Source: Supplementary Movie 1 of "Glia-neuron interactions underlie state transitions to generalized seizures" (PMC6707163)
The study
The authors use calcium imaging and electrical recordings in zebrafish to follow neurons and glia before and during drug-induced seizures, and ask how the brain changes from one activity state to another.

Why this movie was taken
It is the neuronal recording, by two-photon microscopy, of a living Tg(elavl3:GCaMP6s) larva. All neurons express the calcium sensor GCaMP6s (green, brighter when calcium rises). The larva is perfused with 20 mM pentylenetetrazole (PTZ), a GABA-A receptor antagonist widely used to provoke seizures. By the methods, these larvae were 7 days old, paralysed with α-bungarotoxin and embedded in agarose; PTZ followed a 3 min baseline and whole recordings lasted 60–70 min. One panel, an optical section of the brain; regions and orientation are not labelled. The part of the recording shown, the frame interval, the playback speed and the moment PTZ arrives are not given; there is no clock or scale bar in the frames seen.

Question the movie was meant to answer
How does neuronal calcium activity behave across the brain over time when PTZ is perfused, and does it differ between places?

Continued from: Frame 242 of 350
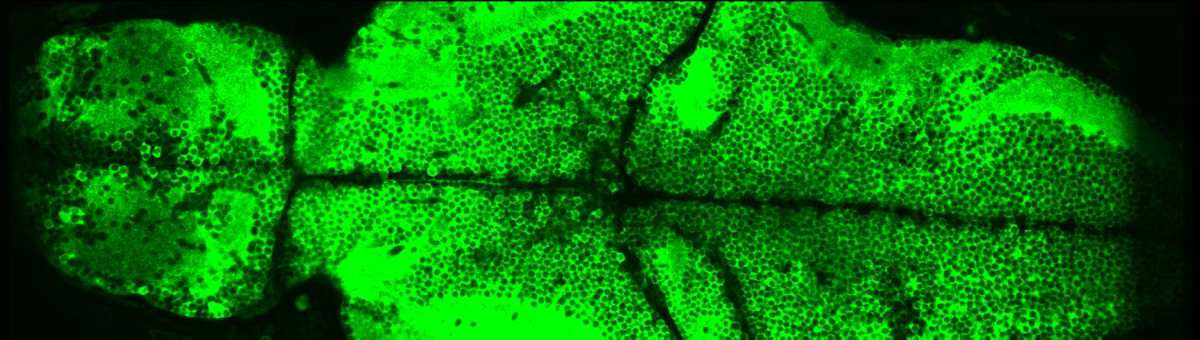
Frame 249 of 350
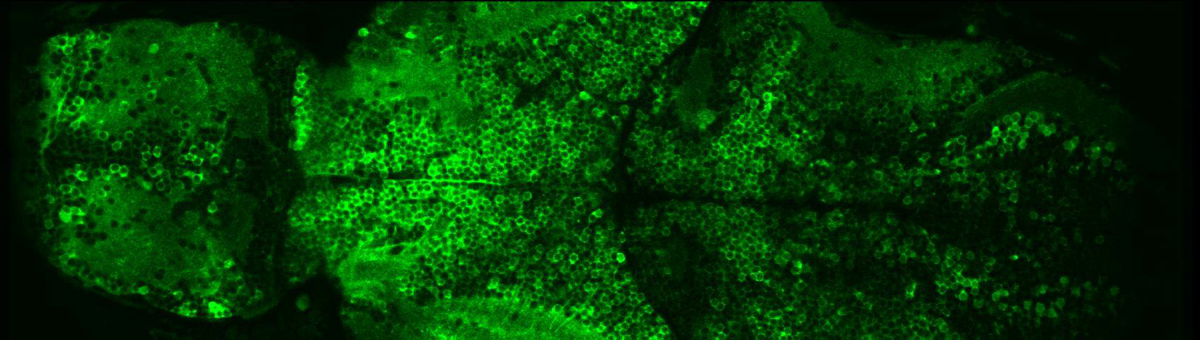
The third discharge shuts down from caudal regions first, without a large glia-like wave. Caudal telencephalic neuropil falls within two frames and caudolateral hindbrain neuropil goes almost as fast, followed by caudal hindbrain somata. Rostral hindbrain fades later, while diencephalon and midbrain again last longest; lateral midbrain neuropil rebounds briefly more than once before dropping in the last frame.

A group of caudal hindbrain somata bordering the silent neuropil stays bright while their medial neighbours darken. Cells in the same places were already bright at the start of the movie, before any discharge, so this is a standing property and not a response to the seizure: tonic firing, slow calcium clearance or high sensor expression.

Anterior-central telencephalic neuropil, which barely joined at onset, fluctuates weakly with the midbrain rebounds and drifts down overall, so it follows the network at low gain.

A short ventricular segment brightens in diencephalon and midbrain from frame 244 on, beside the longest-lasting neurons, and the telencephalic midline line stays dark. A wide glia-like wave is therefore not needed to end a discharge; synaptic depression or hyperpolarising currents fit better, perhaps because recovery since the second was incomplete.

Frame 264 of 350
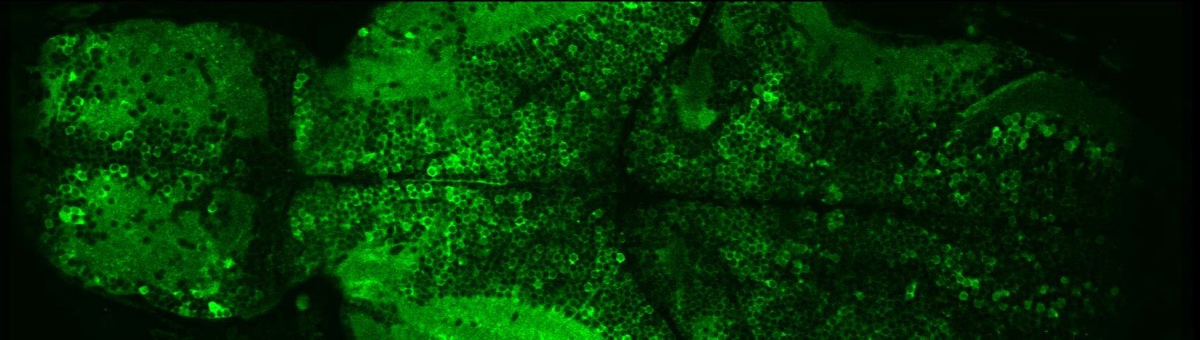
The third discharge relapses: within two frames, nearly all diencephalic, midbrain and hindbrain neurons on both sides are recruited again, and neuropil saturates or nearly so in midbrain and in rostral and caudolateral hindbrain. The shutdown I described last was therefore only a pause, and whatever caused it, probably synaptic depression or hyperpolarising currents, wore off quickly. The telencephalon responds only weakly, mainly in its caudal neuropil. Because caudal hindbrain rejoins at once, refractoriness seems longer here in forebrain, or the ascending drive is too weak to re-engage it.

Caudal hindbrain then drops out within a few frames, while diencephalon, midbrain and rostral hindbrain dip and rebound every two to four frames (254, 256–257 and 259) before collapsing to scattered rings. Strong recurrent excitation could restart these bursts until depression outlasts it. No extensive glia-like wave precedes the collapse, only the short ventricular segment, which dims slowly, again arguing that a wave is not required.

In the last frame lateral midbrain neuropil, diencephalon and rostral hindbrain rise together, in the same pattern that preceded the third discharge, so this is probably renewed build-up.

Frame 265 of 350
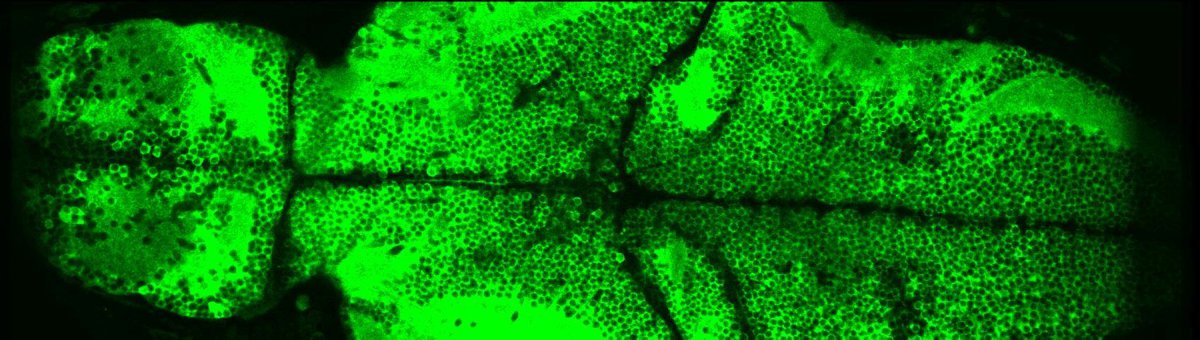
The network enters a fourth generalised, seizure-like discharge. Within one frame interval, nearly every diencephalic, midbrain and hindbrain soma on both sides becomes a ring, including caudal hindbrain cells that had dropped out, and neuropil saturates in several regions. Weakened GABA-A inhibition probably lets recurrent excitation spread again once post-discharge depression has eased.

Caudal telencephalon, which responded only weakly in the relapse, now ignites in both lobes: its almost invisible somata appear as packed rings around saturated neuropil. Neighbouring diencephalic cells keep their positions, so this is recruitment, not a focus shift, and forebrain refractoriness has evidently lifted. Central anterior neuropil rises too, by roughly a third to a half, but looks dark beside the saturated caudal part; its weaker response favours less excitatory input or remaining local inhibition.

All four generalised onsets have now been preceded by one frame in which diencephalon, lateral midbrain and rostral hindbrain brighten ahead of the telencephalon, so this step is most simply read as the start of each discharge. The midbrain ventricular segment is unchanged and no glia-like wave accompanies onset, so neurons lead again.

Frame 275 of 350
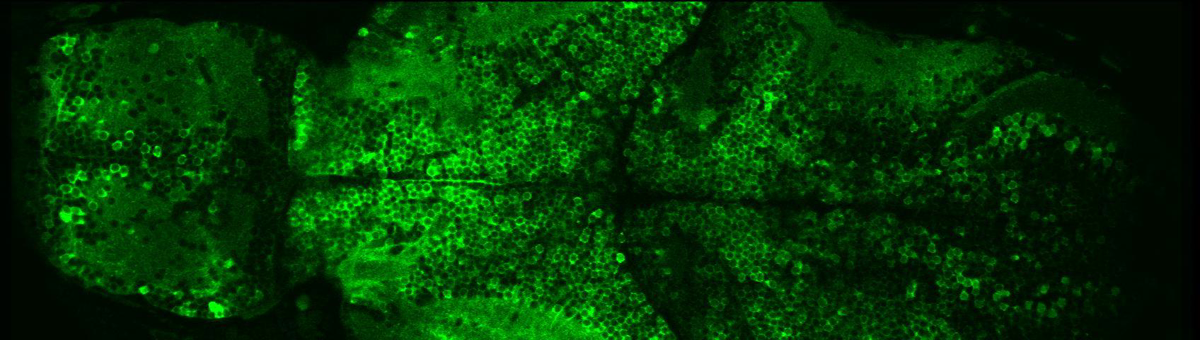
The fourth discharge shuts down from both caudal telencephalon and caudal hindbrain, leaving diencephalon and midbrain to last longest again. Caudal telencephalic neuropil collapses within two frames; its somata remain as rings briefly, then vanish. Caudolateral hindbrain neuropil fades next, and most caudal hindbrain somata follow, except the group bordering that neuropil, which has been bright since the first frames and stays so.

The remaining network then dips and rebounds twice, each time for about a frame (271 and 273), before falling. Midbrain, rostral hindbrain and anterior telencephalic neuropil rebound both times. Caudal telencephalic neuropil joins the first rebound weakly and the second less, and caudal hindbrain somata only slightly brighten. Shared synaptic drive probably still links these regions, with refractoriness deepest at the two caudal ends, not telencephalon-wide.

Only the diencephalic-midbrain ventricular segment lights up, after the caudal telencephalon has collapsed, so a glia-like wave again seems unnecessary for that shutdown; synaptic depression or hyperpolarising currents fit better.

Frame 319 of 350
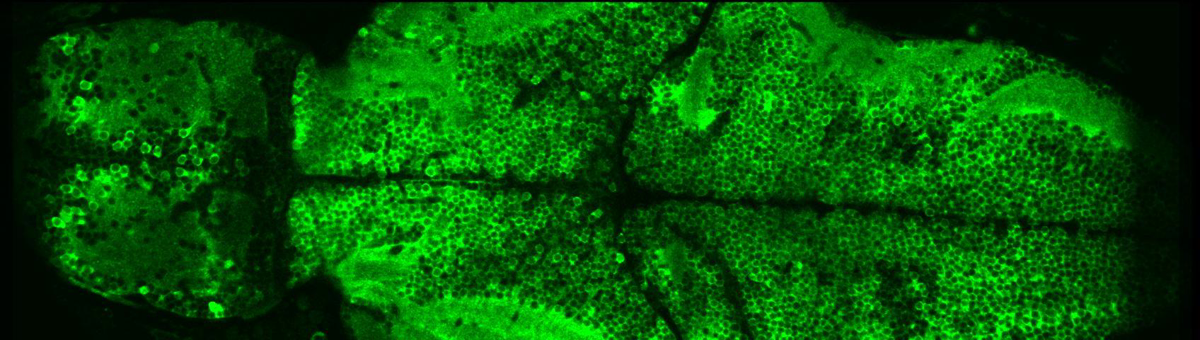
The network now bursts repeatedly, with lulls too short to count as recovery. The fourth discharge collapses to scattered rings, then generalised recruitment of diencephalon, midbrain and hindbrain returns at frames 279, 295 and 318, each after one frame of build-up, with smaller midbrain-led bursts between (284, 289, 305 and 311–312). Lulls at 277, 293, 310 and 316 separate these groups. Recurrent excitation probably rebuilds each time synaptic depression or hyperpolarising currents ease.

The two caudal ends of the brain come apart. Caudal hindbrain and its caudolateral neuropil take full part at 279, 295 and 318, when caudal telencephalon joins only partly, then hardly at all. At 301–302 the reverse happens: the telencephalon ignites in both lobes, caudal neuropil saturating and anterior neuropil nearly doubling, and at its peak diencephalon and midbrain are already falling and caudal hindbrain is nearly silent. Each end may need its own recovery time, or have its own local trigger, so that shared drive finds only one of them ready. Telencephalic circuits can therefore reach full recruitment late, and outlast the posterior brain.

No wide glia-like wave accompanies any of these bursts; the short diencephalic–midbrain segment brightens and dims between them.

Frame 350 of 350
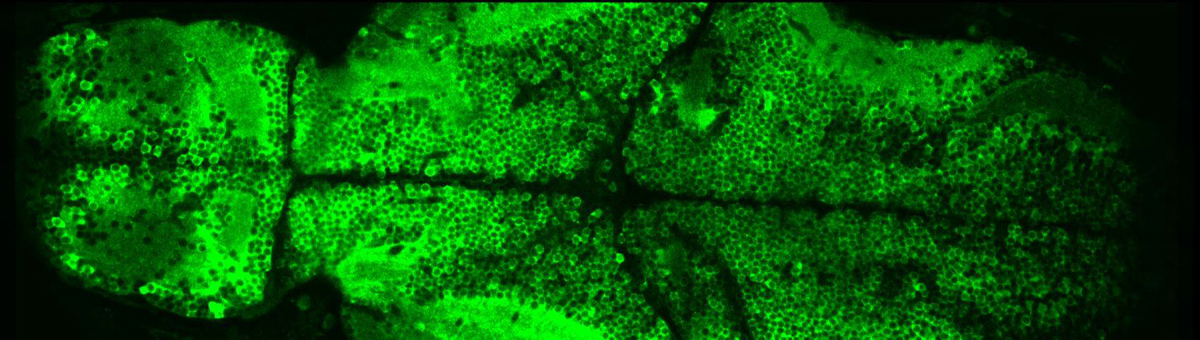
The network keeps cycling between collapse and mass recruitment. Diencephalon, midbrain and hindbrain fall to scattered rings and dim neuropil after frame 320 and again around 335 and 346, with a partial dip at 339. Most diencephalic, midbrain and rostral hindbrain neurons light up again at 329, 336, 340 and 349. Recurrent excitation probably rebuilds each time synaptic depression or hyperpolarising currents ease.

The two caudal regions again dissociate. Caudal hindbrain and its neuropil join fully at 329, when caudal telencephalon stays mostly out. At 336 and 340 neither is fully engaged. At 349 caudal telencephalon ignites in both lobes, with packed rings and near-saturated neuropil, while caudal hindbrain is only partly active and its caudolateral neuropil stays dark. Its refractoriness has probably lifted just as that of the hindbrain has not. Anterior-central telencephalic neuropil hardly changes at this ignition and dims a little in the next frame.

A short diencephalic ventricular segment shows when neurons are quiet, without a wide glia-like wave. The same caudal hindbrain cells stay bright through each lull, as they were at the start of the movie, so they are probably tonically active or rich in sensor.

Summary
Neurons excite one another through glutamatergic connections, which GABA-A inhibition normally restrains; PTZ blocks those receptors. Up to frame 97, neurons fired in scattered, regional patterns, broken by about nine brief bouts shared across midbrain and hindbrain (strongest at frame 36); three were followed within two frames by ventricular, radial glia-like signal, widest at frame 37. At frame 98 a differently patterned rise began in diencephalon, lateral midbrain and rostral hindbrain, and at 99 nearly all neurons there and in caudal hindbrain and caudal telencephalon were recruited. This first seizure-like discharge relapsed at 109, 113 and 119, collapsed by 122 and gave way to patchy activity. Further generalised onsets came at 211–212, 242 and 265, each with the same one-frame build-up, then bursts every few frames to the end (279, 295, 318, 329, 349). The shortening pauses suggest that post-discharge depression increasingly failed to hold excitation back. Wide glia-like waves followed the first two onsets by one to two frames; I saw none later.

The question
Partly. Neuronal activity shifts from patchy (1, 97) to recurrent, bilateral, near-total recruitment (99, 212, 242, 265), then repeated bursts (276–350). Regions do differ. Diencephalon, midbrain and rostral hindbrain lead and last longest; caudal telencephalon ignites a frame later and leaves early (99, 212, 249); anterior telencephalon joins variably, little at 99 and 242 but near saturation at 213–215; and late on caudal hindbrain and caudal telencephalon dissociate (295, 301–302, 329, 349). Other zebrafish work reports both front-to-back spread under PTZ (PMC6424556) and a late forebrain in a glutamate-transporter mutant (PMC9297858). The movie cannot attribute the change to PTZ, because its arrival is unmarked and no untreated larva is shown. It is one plane in one fish; saturation prevents ranking of peak levels, and the frame interval hides finer onset order.

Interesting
First, ventricular, radial glia-like cells light up one to two frames after neurons (37, 101, 213), perhaps sensing transmitter, noradrenaline or potassium. Telencephalic neuropil falls below its earlier level beside the bright line at 101–106 but saturates beside it at 213–215, so the line neither reliably silences nor excites neurons. I am fairly sure of the order, moderately sure of the cell type. The line is also a poor guide to glia at large: in the study's own glial recording of another larva, glial-line signal in forebrain, midbrain and hindbrain keeps rising and falling long after the first discharge. Two-colour imaging with a glial marker, plus silencing glial calcium, would test the link.

Second, the frame before each generalised onset shares one pattern, unlike the earlier hindbrain-wide bouts. Diencephalon, lateral midbrain and rostral hindbrain may form the starting circuit. I am fairly sure of the pattern, not the cause; faster volumetric imaging and local silencing would decide.

Third, late bursts recruit either caudal hindbrain or caudal telencephalon fully (295, 318, 329 against 301–302, 349), seldom both. Different recovery times or separate triggers could explain this; I am moderately sure, as the cases are few. Stimulating each region at set delays after a burst would measure its recovery.

